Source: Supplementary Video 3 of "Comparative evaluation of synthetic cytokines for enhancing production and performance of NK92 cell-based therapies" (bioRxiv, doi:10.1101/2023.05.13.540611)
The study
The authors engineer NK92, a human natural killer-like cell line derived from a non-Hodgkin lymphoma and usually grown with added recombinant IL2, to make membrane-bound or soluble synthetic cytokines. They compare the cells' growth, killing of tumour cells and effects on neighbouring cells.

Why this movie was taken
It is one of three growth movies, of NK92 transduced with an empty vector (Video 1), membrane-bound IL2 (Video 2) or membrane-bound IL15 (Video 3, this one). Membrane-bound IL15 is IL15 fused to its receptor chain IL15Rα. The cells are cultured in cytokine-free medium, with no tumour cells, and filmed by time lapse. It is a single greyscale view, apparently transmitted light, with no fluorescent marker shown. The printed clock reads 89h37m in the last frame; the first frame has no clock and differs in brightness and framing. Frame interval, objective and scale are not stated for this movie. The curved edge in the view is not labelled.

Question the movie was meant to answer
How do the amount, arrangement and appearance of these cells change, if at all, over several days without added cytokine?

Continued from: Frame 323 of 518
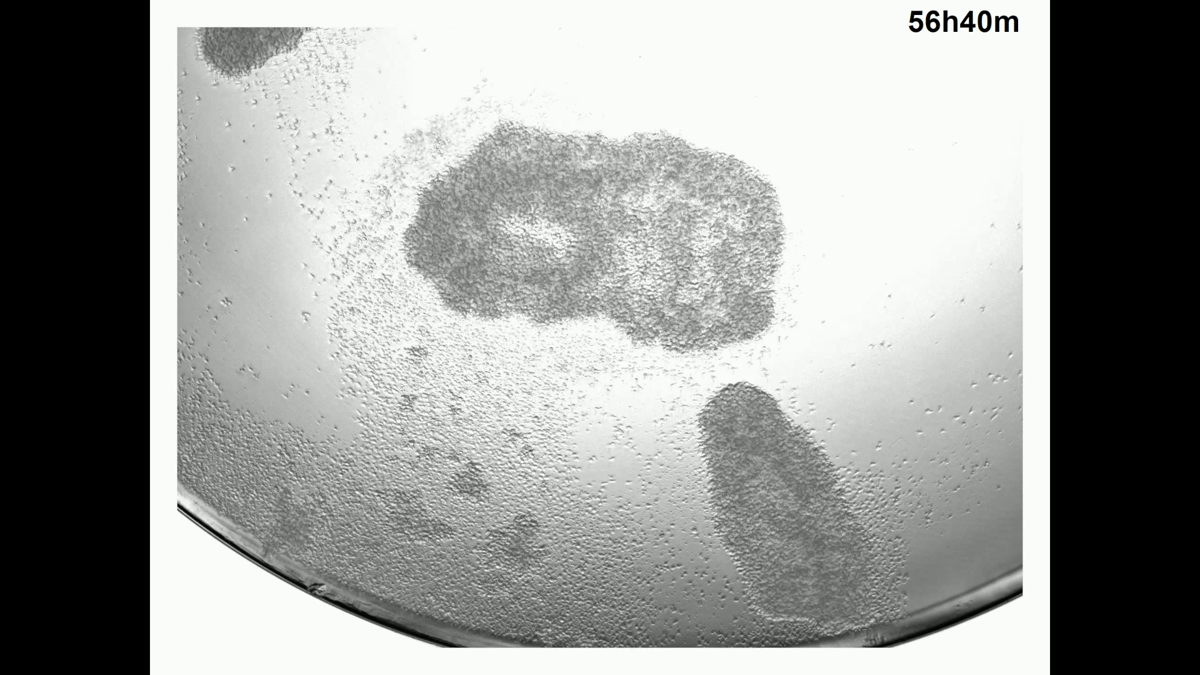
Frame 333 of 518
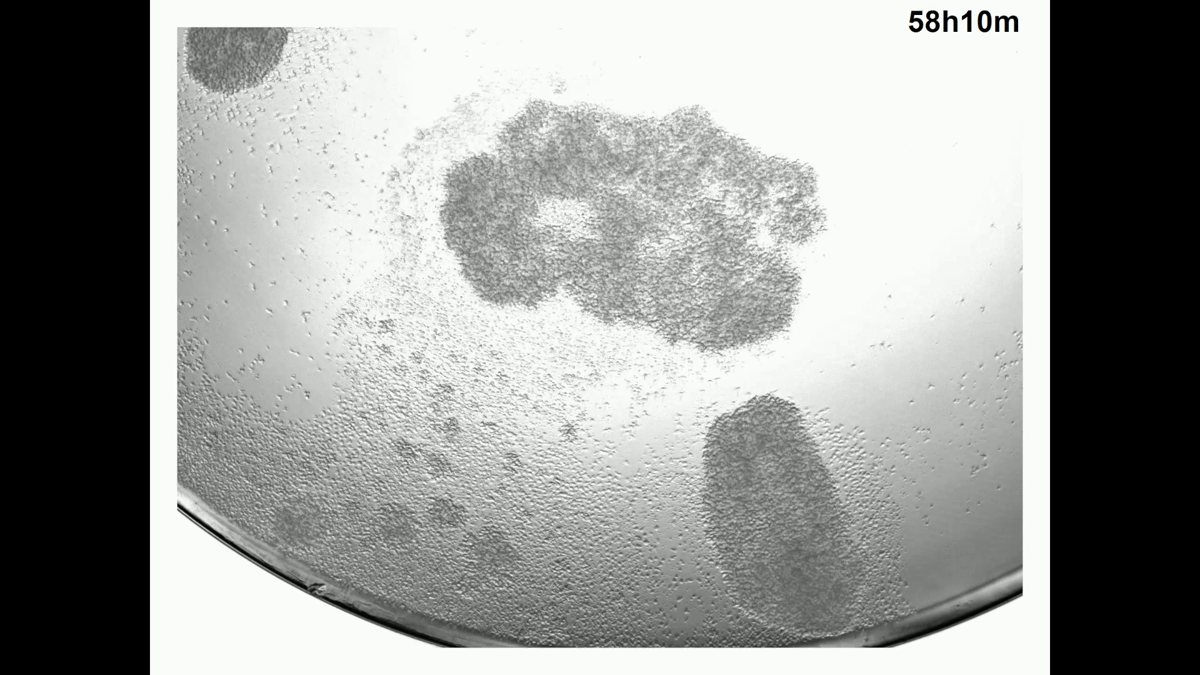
The NK92 aggregate is being pulled and reshaped rather than smoothing further, so my "one body, filling seams" reading was too simple. Its outer half, already thin and patchy, developed more pale spots by 57h10m. By 57h40m one had broken through the free margin as a notch, still open at 58h10m. Clefts also formed at the other end, dividing it into lobes, while the older pale centre persisted. Cells probably crawl in competing directions and part where the layer is thinnest; local detachment or death is possible, but no obvious burst of released cells supports it.

The whole aggregate moved away from its trailing loose cells, while small groups nearer the wall mostly shifted the opposite way, so crawling or circulating flow fits better than uniform drift. Several of those groups became rounder and more compact, showing that loose cells can still adhere.

The rod has shortened into a smooth oval, so it is now rounding, slowly. This activity is compatible with IL15 support, but division is still not resolved.

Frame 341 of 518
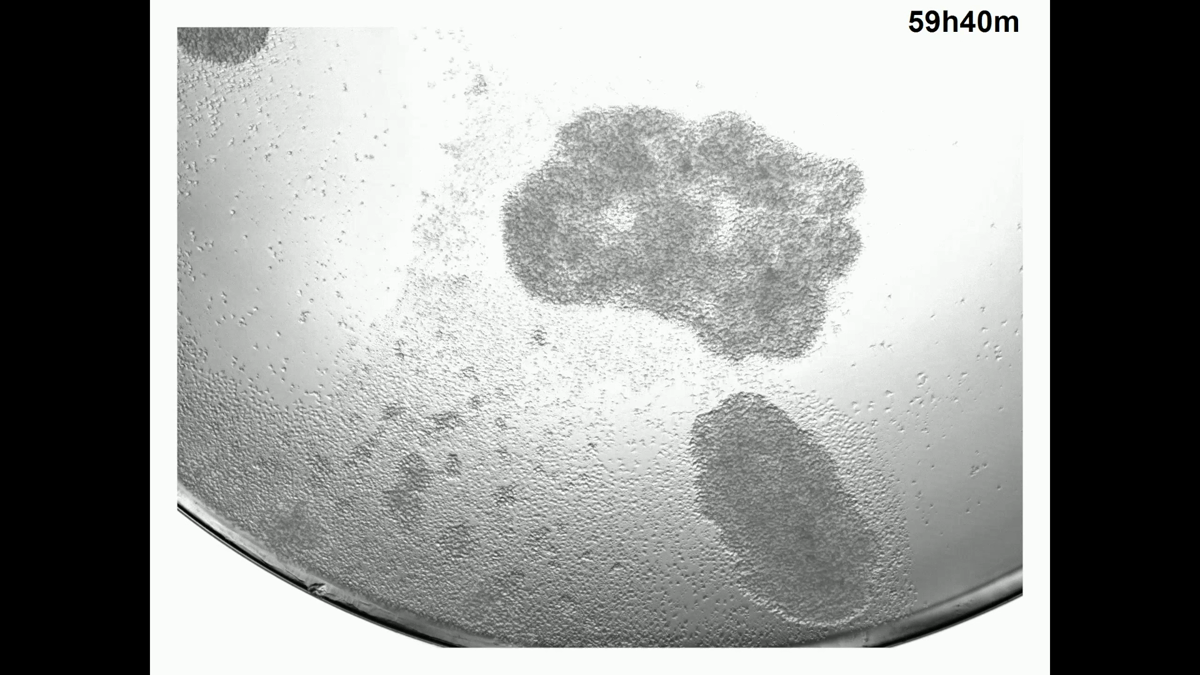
The NK92 aggregate is resealing its outer end while it travels. The notch in its free margin had narrowed by 58h40m and closed into shallow clefts between small lobes by 59h40m, so that tear was reversible. The older pale centre shrank, mostly in the last half hour, while a new one opened in the other half. Small dense spots also appeared, probably where cells piled up as they crawled, so thinning in one place accompanies thickening in another.

The trailing edge advanced farther than the leading end, shortening the aggregate and smoothing its inner cleft into a broad concavity. Loose cells left behind began gathering into small clumps. Some groups near the wall loosened as others formed an elongated body, possibly by joining, so their earlier compaction was not stable.

The rod tilted but did not keep rounding, so my "now rounding" reading was premature. The cells remain cohesive and active near 60 hours without added cytokine, compatible with IL15 support; division is still unresolved.

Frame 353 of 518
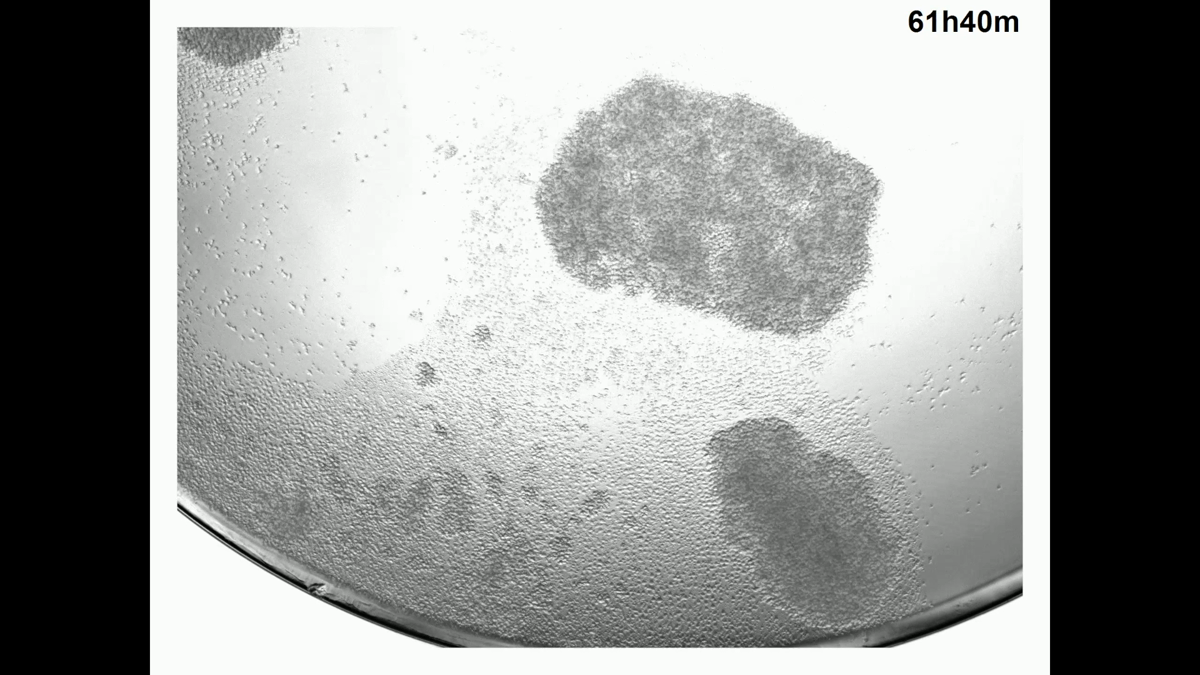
The NK92 aggregate has pulled its lobes and holes into a more continuous, blunt-edged mass. The clefts at its outer end had nearly gone by 61h10m and the broad concavity facing the rod flattened. The older pale centre shrank early, while its neighbour stayed distinct until about 60h40m, then gave way to several smaller thin patches. Cells probably crawled into these gaps from thicker areas, evening out the layer. This smoothing is incomplete: a ragged, thin corner appeared on the trailing side.

The aggregate kept moving away from its trailing cells. It first came slightly nearer the rod, then the gap widened after 60h40m without contact, so proximity again did not commit them to fusion. The rod gained a shoulder instead of rounding.

The loose cells are being redistributed. Much of the floor the aggregate had left emptied into a bare patch with a sharp edge, its textured cover falling from roughly 40% to under 20%, while the carpet looks fuller between the large bodies. Collective crawling or flow explains such clearing better than scattered death, and it makes redistribution at least part of the filling elsewhere. Two trailing clumps compacted, whereas groups near the wall briefly connected, then separated and thinned. Sustained remodelling remains compatible with IL15 support.

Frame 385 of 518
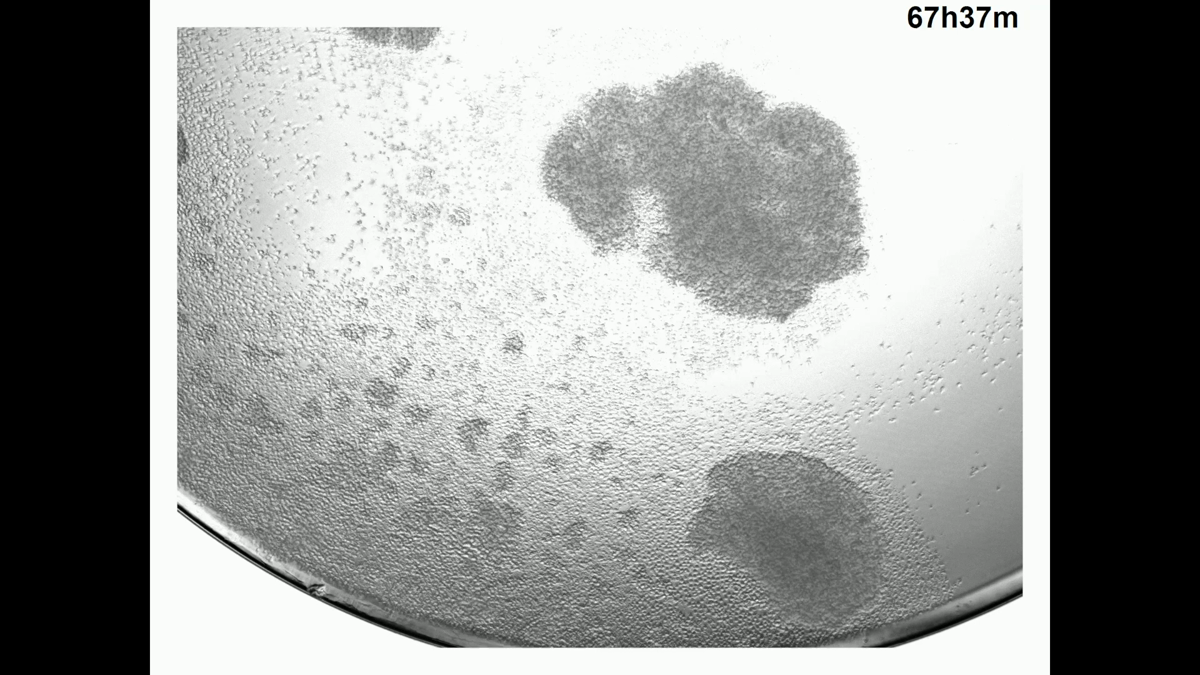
The NK92 aggregate is splitting at one end while the rest compacts. Near its ragged trailing corner, a pale gap at 63h10m became a cleft by 65h10m and a wide bay by 66h10m, with an opposing notch. The end lobe still hangs on by a broad bridge, so competing crawling probably parted a thin region without full separation. The main body became darker and more even as its central gap closed, and the aggregate's footprint shrank by about a tenth, suggesting inward piling of cells.

The rod's shoulder first deepened into a notch, then smoothed into a broad oval, mostly after 66h40m, showing again how reversible its shape is.

Loose cells formed more small clumps, and the carpet refilled formerly sparse floor unevenly: cover there rose by 65h10m, slipped back, then jumped from about 60% to 90% between 66h40m and 67h37m. That is too fast for division alone, and the reversal shows cells coming and going, so migration or flow is likelier, especially as the floor beside the large aggregate thinned. That last gap in the clock is longer than the others, and the empty-vector and membrane-IL2 movies also resume at 67h37m after a gap of about an hour or more, so a plate-wide pause, with handling or disturbance, is possible. The abundant, adhesive cells remain compatible with IL15-supported growth, but do not isolate it.

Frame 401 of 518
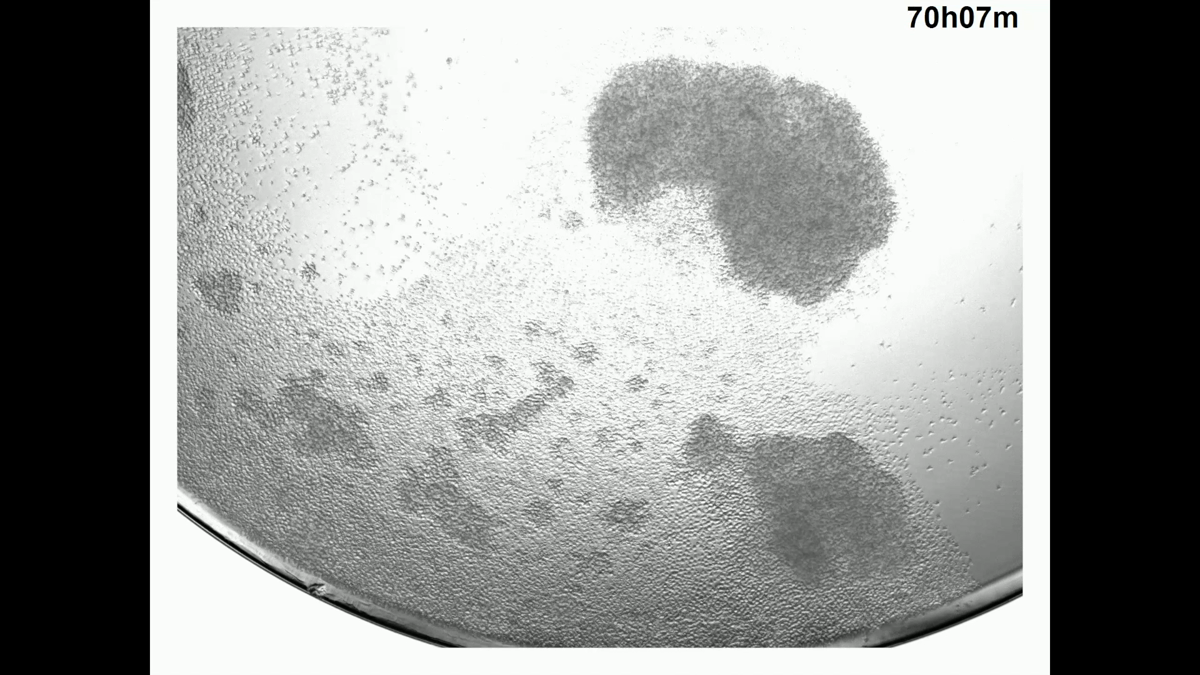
The NK92 cells are reuniting the large aggregate while building a second generation of clusters from the loose-cell carpet. The end lobe did not split off, so my "splitting" reading was premature: its bridge thickened, the opposing notch flattened by 68h37m, and the mass became a smooth crescent. The bay stayed open, however, broadening as the lobe's ragged tip drew back, mostly after 69h07m, and thinly scattered cells lie in it, perhaps left behind.

In the carpet, small clumps enlarged and joined into several irregular bodies, most clearly after 69h37m. Merging this fast points to adhesion more than division, but it shows that many loose cells remain adhesive, which weakens the idea that they are mainly dying.

The rod extended an arm that narrowed into a knob on a thin neck by 70h07m, probably cells crawling outward, perhaps toward or with captured clumps. The carpet's edges sharpened as floor beyond them cleared, suggesting collective movement or flow. The cells look active at 70 hours, compatible with IL15 support; net growth remains unresolved over this interval.

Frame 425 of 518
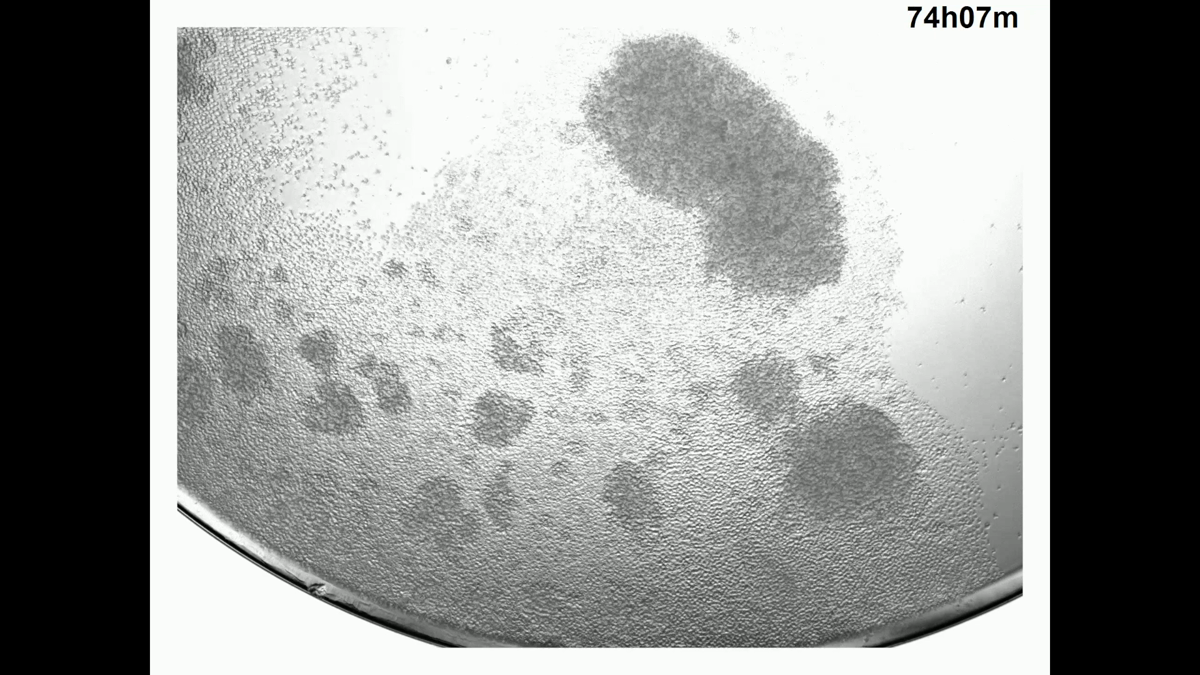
The NK92 cells are consolidating some clusters while a near-continuous sheet of loose cells spreads around them. The large aggregate lost its bay, mostly by 72h07m, as the ragged lobe shortened, and the crescent became a stout bar with a shallow waist. Loose cells progressively occupied the vacated floor and advanced around the aggregate's outer side. Its smaller footprint suggests that shedding feeds the sheet, though piling up, crawling or flow could contribute.

The rod's knob enlarged, then separated, with a clear gap by 73h37m, while the rod changed from a tapered body to a nearly round one. Adhesion therefore permits exchange and separation as well as fusion. Most clusters in the sheet also rounded: the elongated one curled up and compacted by 72h07m, although a looser cluster assembled beside it later.

Compared with the sparse opening, loose cells alongside clusters now make net expansion likely, consistent with IL15-supported division, but four hours cannot measure its rate.

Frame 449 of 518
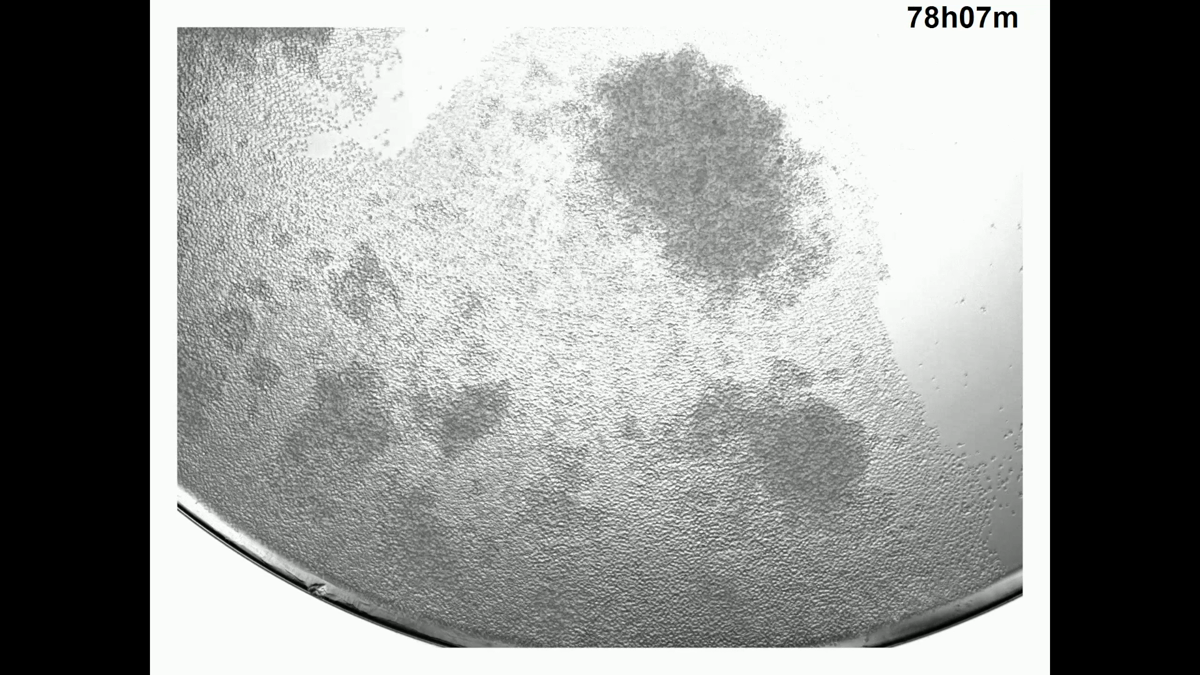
The NK92 cells are now shifting from compact clusters into the surrounding sheet. The large aggregate lost its waist by 76h07m, then frayed, with a loose fringe growing mostly after 76h37m around a smaller dense core. This shows shedding more directly than before, though cells joining from the sheet could contribute to the fringe. Several clusters near the wall also blurred into the sheet, so their earlier rounding did not last. In a crowded sheet, cells touch neighbours everywhere, probably reducing the adhesive advantage of staying piled up; weaker adhesion from nutrient depletion is an alternative.

Fusion continues alongside: small clusters farther along the wall merged by 75h37m, and the rounded former rod touched its neighbour, probably its lost knob, by 77h37m.

The sheet filled much of one bare area, mostly after 76h37m, but retreated slightly on the other side, so collective movement contributes. The persistent dense population fits IL15-supported expansion, though dispersal here inflates covered area.

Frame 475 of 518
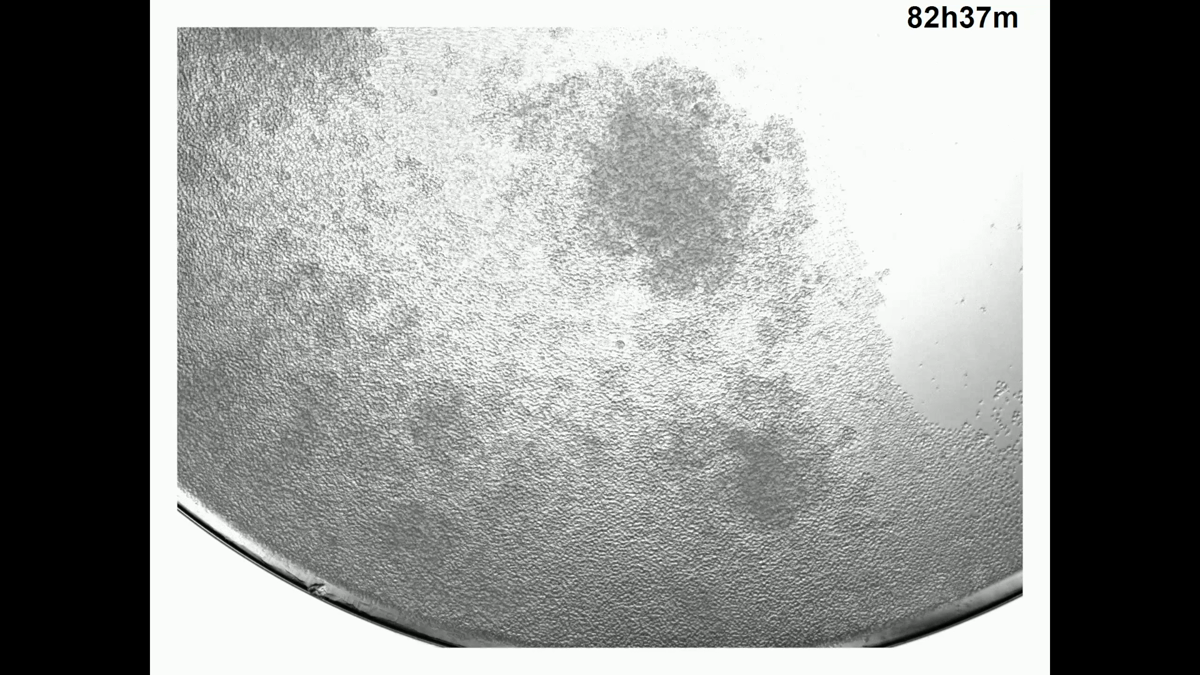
The NK92 population is dispersing into a nearly continuous sheet, and its clusters are being absorbed. The large aggregate's dense core shrank by about a third while a loose fringe broadened around it, mostly after 79h37m, leaving lobes on the side facing the bare floor. Because the fringe grew as the core shrank, cells are probably crawling out of the pile, which strengthens the shedding reading.

Two clusters near the wall met by 78h37m and formed a joint band, but it had largely dissolved into the sheet by 81h37m. The former rod also kept a smaller, fainter core. Contact no longer ensures compaction, as expected if sheet neighbours offer similar adhesion; waning adhesion from depleted medium remains possible.

The sheet closed one bare patch by about 81h07m and thickened beside the wall, where a dense patch at the view's edge also spread inward. On the other side its long edge beside the aggregate withdrew from the bare floor, while the part of that edge nearer the wall held still. The aggregate's cells are therefore spreading within a margin that is itself pulling back, so crowding alone does not drive the sheet, and collective inward movement probably contributes. Without widespread visible break-up of cells, this abundance fits IL15-supported expansion, though unstacking and entry from outside the view still exaggerate it.

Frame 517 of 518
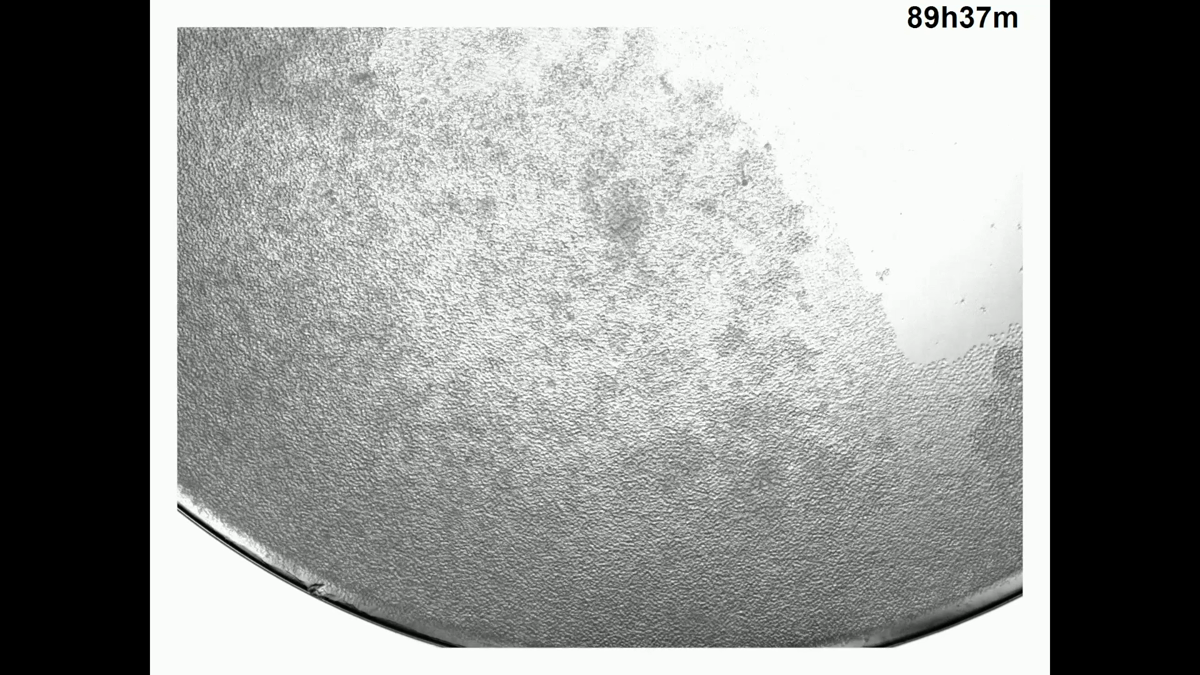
The NK92 clusters have almost completely unstacked into one broad, fairly even sheet. The large aggregate's dense core shrank steadily, reaching a small remnant by 89h37m, while the former rod's core faded into its surroundings, mostly by 88h07m. Cells at similar texture and density replaced both without widespread visible fragmentation, so outward crawling explains the loss better than death. Crowding that equalises contacts, or adhesion waning in depleted medium, could each drive this.

The sheet's lobes beside the aggregate smoothed into a straighter margin that kept withdrawing from the bare floor, while nearer the wall the edge held and another front advanced. The sheet is therefore shifting as well as spreading. Specks on the bare floor stayed put, giving no sign of strong flow. A dense patch with a sharp border entered from outside the view after about 87h, and another persists at the opposite edge, so piling has not ended everywhere.

From a sparse start to a nearly covered floor, net expansion is likely and fits tethered IL15 replacing added cytokine. In the matching empty-vector movie, cover over these hours is far lower and below its own earlier peak, which supports a cytokine effect, although one view of each culture is compared. Unstacking and migration prevent a fold estimate.

